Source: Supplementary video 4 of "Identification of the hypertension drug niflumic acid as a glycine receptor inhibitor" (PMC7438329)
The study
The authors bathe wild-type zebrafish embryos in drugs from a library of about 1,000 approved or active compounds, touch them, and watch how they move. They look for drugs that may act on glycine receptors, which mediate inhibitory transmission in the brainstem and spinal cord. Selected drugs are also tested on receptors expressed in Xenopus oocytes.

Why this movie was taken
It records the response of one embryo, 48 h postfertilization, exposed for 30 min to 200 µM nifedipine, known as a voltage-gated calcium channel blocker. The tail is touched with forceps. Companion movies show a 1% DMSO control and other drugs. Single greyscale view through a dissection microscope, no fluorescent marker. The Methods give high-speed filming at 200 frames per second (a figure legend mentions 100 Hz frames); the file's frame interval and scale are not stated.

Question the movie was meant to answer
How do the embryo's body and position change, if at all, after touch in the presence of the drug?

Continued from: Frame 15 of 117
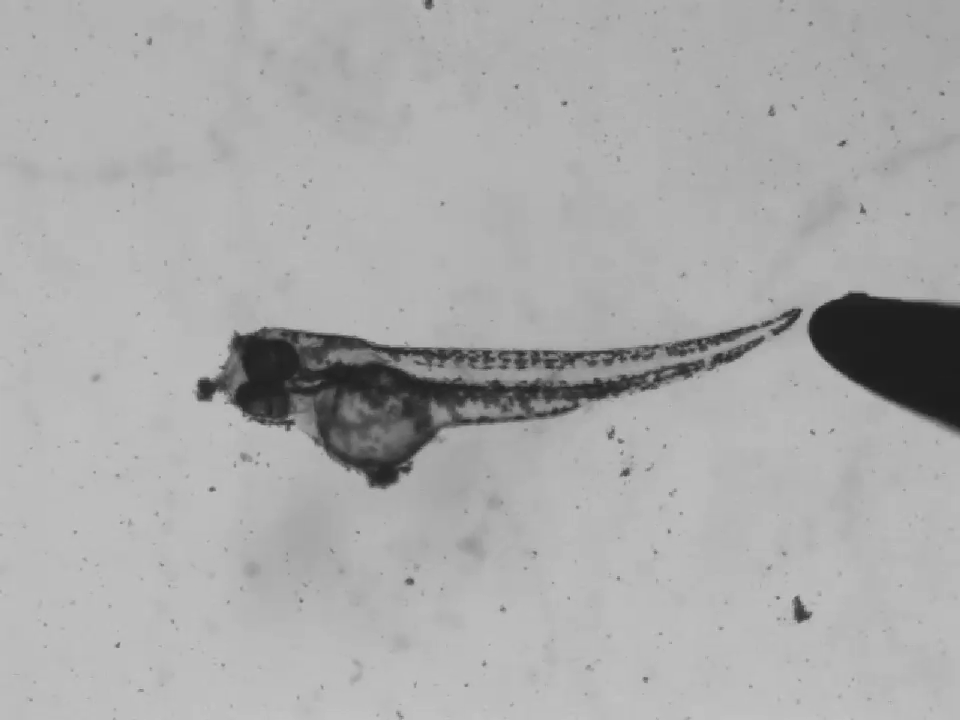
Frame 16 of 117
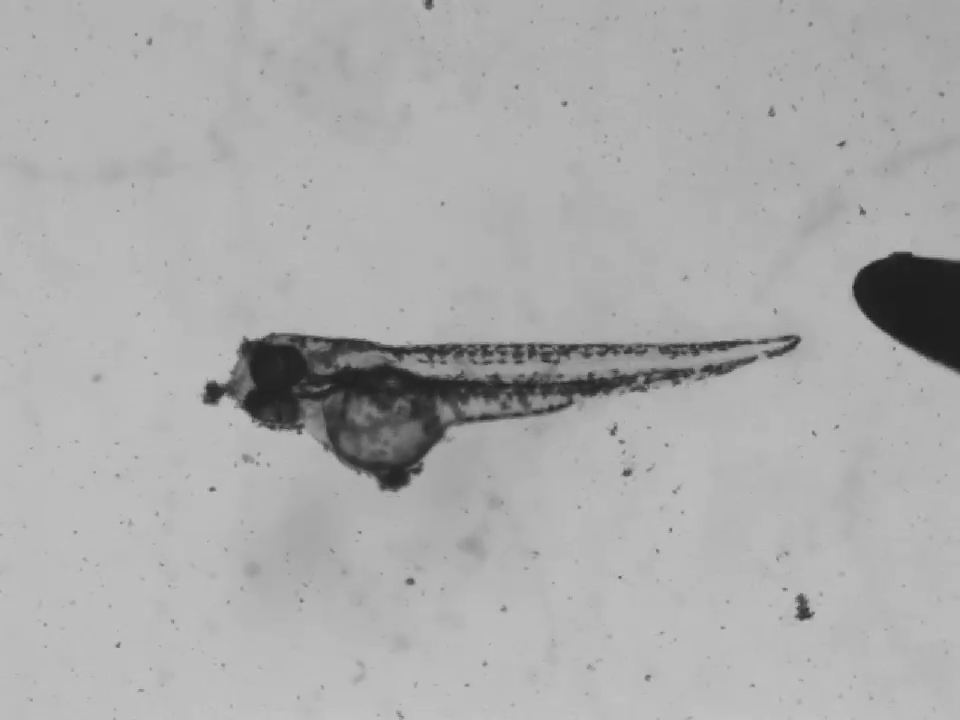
The embryo's trunk muscles are now more likely to be contracting on both sides at once, although the evidence is still indirect. With the forceps well clear of the skin, the tail swings back and most of its dorsal bend unwinds. That swing alone could be elastic recoil of a pushed tail. Straightening should lengthen the head-to-tail span, however, and instead it falls by roughly another 2%, as head and yolk move tailward while the tail tip gains no ground. The stretch from head to the end of the yolk extension shortens by about 4%. This weakens the passive-recoil explanation for the shortening raised in the last note.

Co-contraction of left and right myotomes would stiffen and straighten the body while shortening it, as expected when picrotoxin weakens reciprocal glycinergic inhibition. The touch pathway and muscle would then still work. A left–right bend seen obliquely, toward or away from the viewer, could also shorten the outline, and the small change does not rule this out. No alternating strokes are visible yet.

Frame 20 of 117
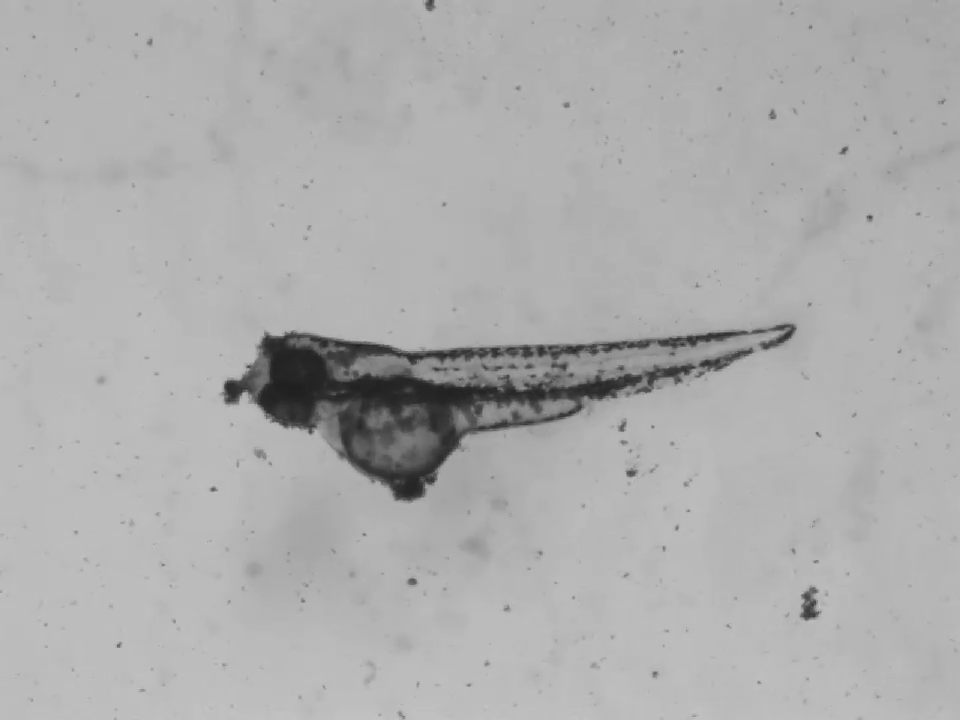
The embryo's myotomes are most likely contracting on both sides at once, and the response eases slightly at the end. With the forceps gone, the head-to-tail span falls by about another 5%, to roughly 9% below rest, then recovers by 1–2% in the last frame as the tail extends a little. The head moves tailward and the tail tip moves headward, and shortening now reaches the tail behind the yolk extension, so drag or recoil no longer explains it well. The trunk stays nearly straight, with no C-bend or left–right strokes, whereas the companion control bends sharply and swims away. The tail also looks a tenth to a fifth deeper, which could be bulging myotomes or a slight roll. Rolling alone would not shorten the body, but some tilt remains possible.

This resembles the touch-evoked shortening of bandoneon mutants (PMC4925712) and of the companion strychnine embryo, so picrotoxin is probably weakening glycinergic commissural inhibition. Its block of GABA-A receptors is a less likely cause: a GABA-A antagonist left the tail-beat rhythm intact in 3-day larvae (PMC7029186). Prolonged acetylcholine action at the muscle could look similar.

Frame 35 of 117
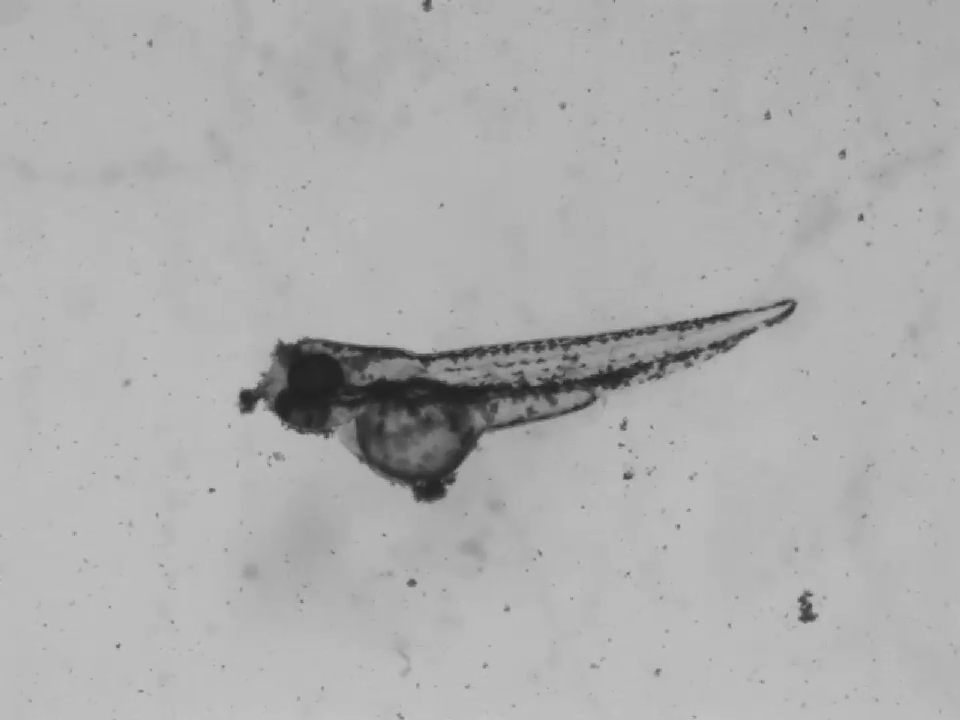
The embryo holds its shortened posture without starting to swim, so both sides' myotomes are probably still active. The slight lengthening seen last time is lost again within two frames. The stretch from head to the end of the yolk extension stays about 8% shorter than at rest, and the whole head-to-tail span ends about 1–2% below its last value, mainly behind the extension. The companion strychnine embryo also holds its shortening after touch.

The whole body slides tailward by a few per cent of its length early in the interval and then almost stops, while the tail tip rises slowly dorsally. Head, yolk and extension move together, and nearby particles barely drift, so this is residual glide with a slow pivot. Dorsal curving or tilt could explain part of the extra shortening behind the extension.

No left–right strokes appear, whereas the companion control swims out of view. Sustained discharge on both sides from weakened glycinergic inhibition would fit; slow muscle relaxation, as in zebrafish with a faulty muscle calcium pump (PMC4925712), could also hold the body short.

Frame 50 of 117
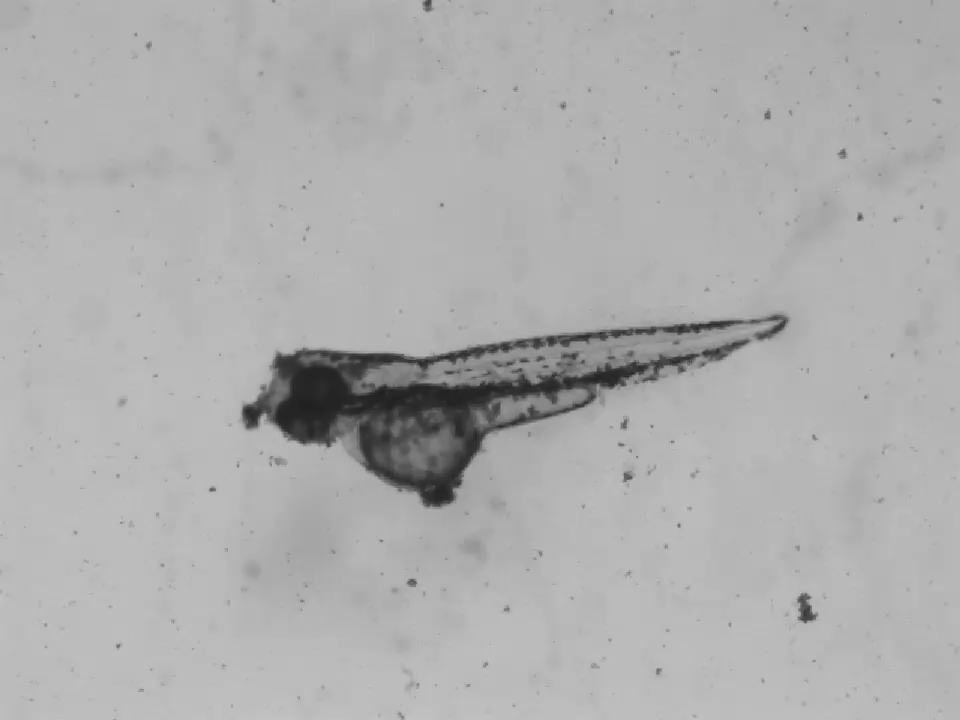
The embryo stays shortened and slowly changes posture, with no swimming. The stretch from head to the end of the yolk extension keeps its reduced length, while the tail behind it shortens by about 5%, so the head-to-tail span loses about another 2% and is now roughly 11% below rest. Two-sided muscle tone that persists is a good explanation, because a body merely settling after a brief contraction should regain length.

Head and tail tip both sink ventrally while the mid-trunk and the end of the yolk extension hardly move, so the dorsal tail curve unwinds and the back becomes slightly arched. The eyes overlap more and the body turns toward a side view, suggesting a slow roll. The tail's straightening should lengthen the outline, so dorsal curving no longer explains the loss; tilt toward or away from the viewer still could.

The continued lack of left–right strokes fits weakened glycinergic alternation under picrotoxin. Slow muscle relaxation would look the same from outside.

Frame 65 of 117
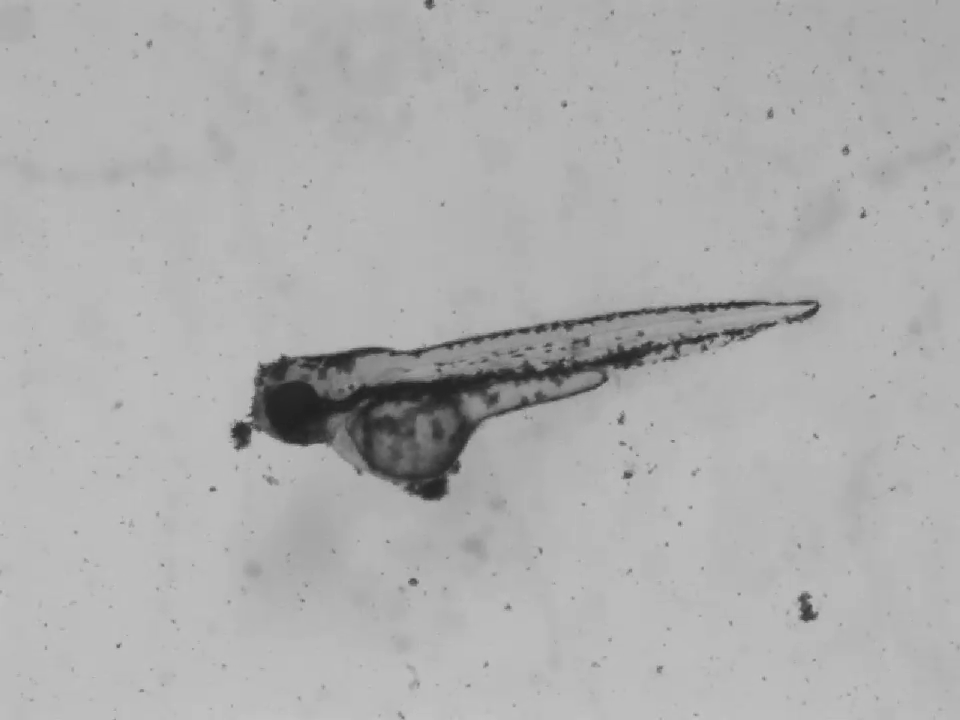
The embryo's trunk and tail lengthen again, most likely because myotomes on both sides are relaxing. The body stays short until about frame 53, then regains roughly 8% of its span, mostly within the next eight frames or so. The head moves forward while the tail tip moves backward, with nearby particles shifting far less. The stretches in front of and behind the end of the yolk extension gain by similar proportions, whereas the head itself does not lengthen, so a whole-body tilt explains it less well. The embryo also rolls onto its side, the eyes coming into full overlap, so a trunk bend toward or away from the viewer could be unwinding instead.

No reversing bend appears, unlike swimming. Contraction held for some thirty frames and then released together along the body would fit sustained motor discharge on both sides, ending as drive stops, with picrotoxin weakening the inhibition between them. Prolonged cholinergic drive or slowed muscle relaxation would look similar. Release argues against irreversible contracture.

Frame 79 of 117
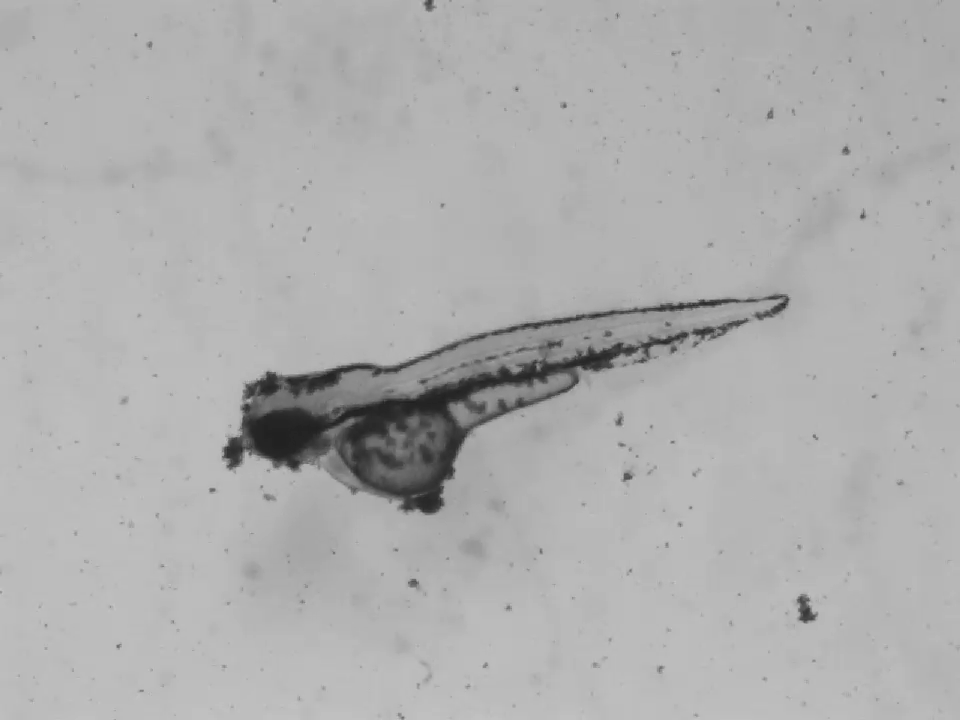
The embryo stays still at first, then its trunk probably contracts weakly again from about frame 70, with no new touch. The tail tip starts moving headward before the snout advances and travels about three times as far along the body, so the head-to-tail span falls by about 3%. The loss lies between the snout and the end of the yolk extension, which shortens by about 5%; the tail behind it keeps its length. The snout also dips ventrally, the back arches, the notch behind the head deepens and the body rolls, foreshortening the eye and exposing different melanophores over the yolk. Roll with ventral head flexion, or a left–right bend along the line of view, could therefore account for much of the change.

The yolk shifts slightly headward too, beyond nearby particle drift, so the body slides forward a little, by weak propulsion or glide. Without visible alternating strokes, a second two-sided discharge under weakened glycinergic inhibition fits, as does prolonged cholinergic drive. If muscle caused this, the relaxation in the last note did not end the response.

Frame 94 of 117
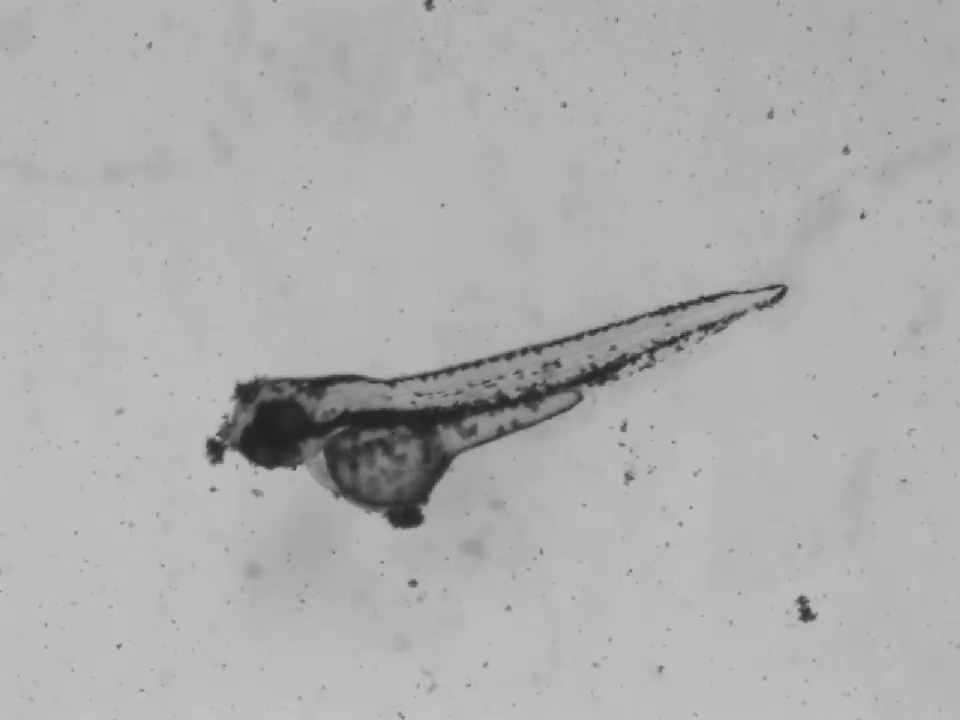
The embryo's trunk extends again and its tail flicks dorsally once, without going on to swim. Head and yolk move forward while the end of the yolk extension shifts slightly tailward. Head-to-tail span grows by roughly 3–4%, mostly in the region that shortened last time. Because these parts separate, stretching or untilting fits better than the body simply gliding forward.

At frames 81–86 the arched back flattens, the notch behind the head opens and the tail curves dorsally, the quickest movement since the shortening after touch; the tail then straightens more slowly as the head nearly stops. No tool touches it, so a short burst of muscle activity or elastic release of a bent trunk must drive the flick. The eye regains its rounder outline and the otic vesicle becomes clearer, so roll and head extension probably contribute to the lengthening.

The companion strychnine embryo also curves its tail dorsally once as it lengthens, so this may be part of the release of two-sided tone. A weak left–right bend seen obliquely remains possible, in which case some alternation survives.

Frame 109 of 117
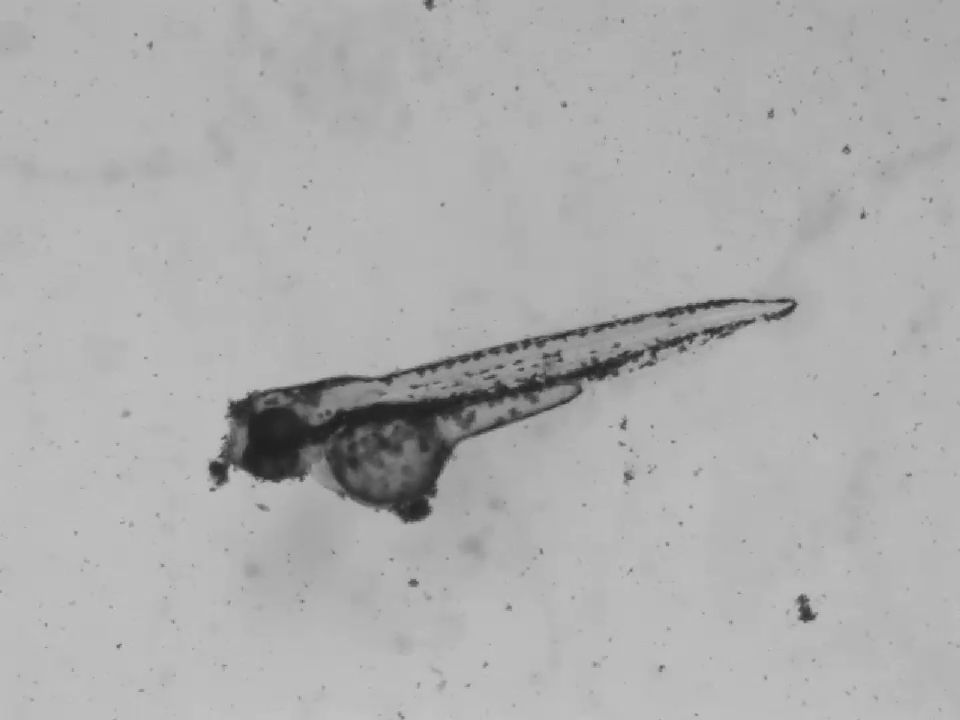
The embryo's trunk and tail are slowly settling out of their dorsal curve, with no new contraction and no swimming. Head and tail tip both sink ventrally while the mid-trunk and the end of the yolk extension shift slightly dorsally, all gradually and without reversal. Nearby particles stay put, so flow is an unlikely cause.

The head-to-tail span grows by only about 1–2%, and the stretches in front of and behind the end of the yolk extension keep nearly the same length. Straightening therefore accounts for most of the gain, so this interval adds little evidence for relaxing two-sided tone. The melanophore pattern over the yolk also changes, suggesting a slight roll.

Passive elastic recovery is the simplest explanation, although fading muscle tone could look the same. The embryo has moved only a little since the touch, and the absent alternation still fits weakened glycinergic inhibition under picrotoxin.

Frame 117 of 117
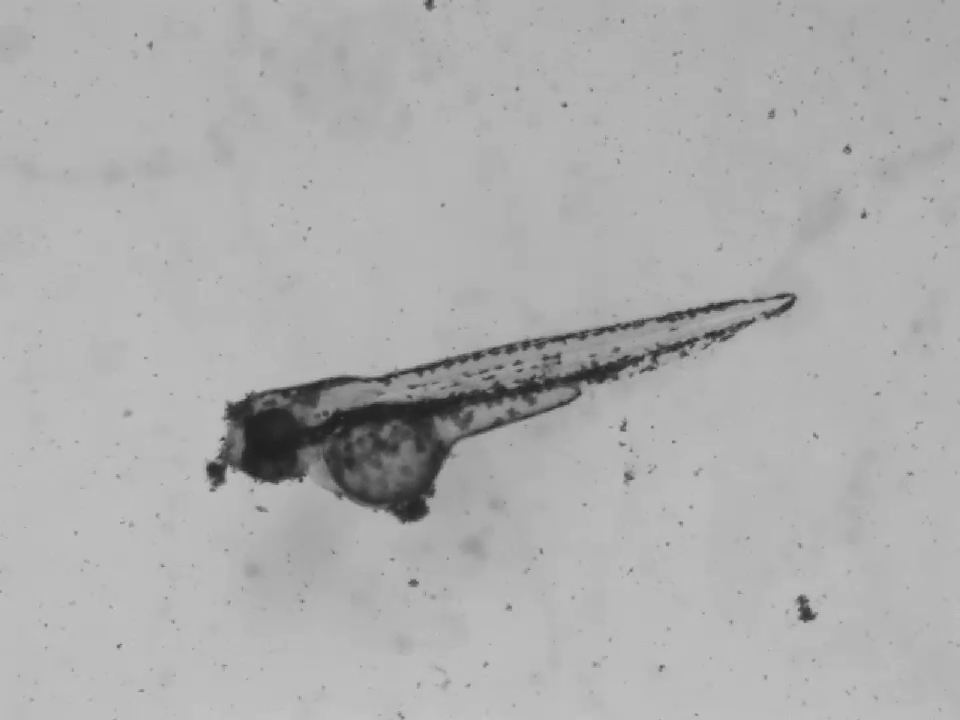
The embryo is nearly back at rest, with no further contraction and no swimming by the movie's end. The last part of the tail, which levelled off ventrally, gradually lifts a little until it follows the line of the trunk. Head and yolk slip slightly forward while the end of the yolk extension hardly moves. The head-to-tail span gains less than about 1%, so straightening, slight roll and drift are enough to explain it. The small reversal at the tail is slow and local, so elastic settling fits better than a swimming stroke.

Over the whole movie, touch produced trunk shortening that was held and then released, with little displacement and no clear left–right alternation. This accordion-like response would fit picrotoxin weakening glycinergic commissural inhibition, and it shows that touch input and skeletal muscle still worked. Prolonged cholinergic drive or slow muscle relaxation remain possible, and tilt affects the measured shortening. Because picrotoxin also blocks GABA-A receptors, only direct tests on glycine receptors could identify that target.

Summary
In an untreated embryo, touch excites Rohon-Beard neurons, which drive hindbrain and spinal circuits. Motor neurons then contract the myotomes, while glycinergic commissural neurons silence the opposite side, so the body bends left and right and swims. The companion control embryo does this and leaves the field.

The drug here is most likely 5 mM picrotoxin: the other four movies of the set fit the control, strychnine, nifedipine and niflumic acid.

The embryo was not moving actively before contact (frames 1–9), apart from a slight lean of the tail away from the approaching tool. The forceps then pushed the tail dorsally, probably passively (10–14). As contact ended, the trunk shortened within about five frames without a C-bend (15–19), most likely because both sides contracted together. It stayed short, roughly 9–11% below rest, until about frame 53, then lengthened within about eight frames. It probably shortened weakly again by 79, flicked its tail dorsally while extending (81–87), and settled by 117, about 2% short of its starting length. Roll and tilt contribute to these values.

At the filming rates given, 117 frames would span about 0.6–1.2 s. The control's bend reverses about every two frames, a cycle of about four frames; at 100 frames per second that is about 25 Hz, inside the 20–40 Hz range recorded in larvae (PMC7029186), so the longer estimate is more likely.

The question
The movie answers it partly. After touch, the embryo shortens along its axis, holds that posture and then recovers (frames 15–65), instead of making a clear C-bend and alternating strokes. It does not swim away: by frame 117 it has pivoted by about 20° and the yolk has moved only about a tenth of a body length, partly through the forceps' push (10–14).

The strychnine embryo shortens by a similar 8–9% after touch, and bandoneon glycine-receptor mutants also shorten (PMC4925712), so weakened glycinergic inhibition is the best reading. Zebrafish glycine receptors are picrotoxin-sensitive, many heteromers included (PMC6130310). The drug also blocks GABA-A receptors, so behaviour alone does not identify the target. One oblique view cannot exclude a bend along the line of sight, and prolonged cholinergic drive or slow muscle relaxation could look similar.

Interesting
1. The shortening is held for some thirty frames and then released quickly (19–61). This suggests sustained motor discharge on both sides, not one twitch; slow muscle relaxation is an alternative. Moderate confidence. Test: record left and right motor nerves in paralysed, picrotoxin-treated embryos.

2. The trunk probably shortens again without new touch (70–79), then the tail flicks dorsally as it extends (81–87). The strychnine embryo also curves its tail dorsally once as it lengthens, so this may be part of how two-sided tone ends. Low confidence, because roll and head flexion occur too. Test: film from dorsal and side views together.

3. The embryo rolls from an oblique posture to its side, with the eyes overlapping by frame 65, and does not right itself by the end. The strychnine embryo also ends in a different roll posture. The cause could be unbalanced muscle tone, poor postural control or passive settling. Test: compare roll in control, drug-treated and paralysed embryos given the same push.

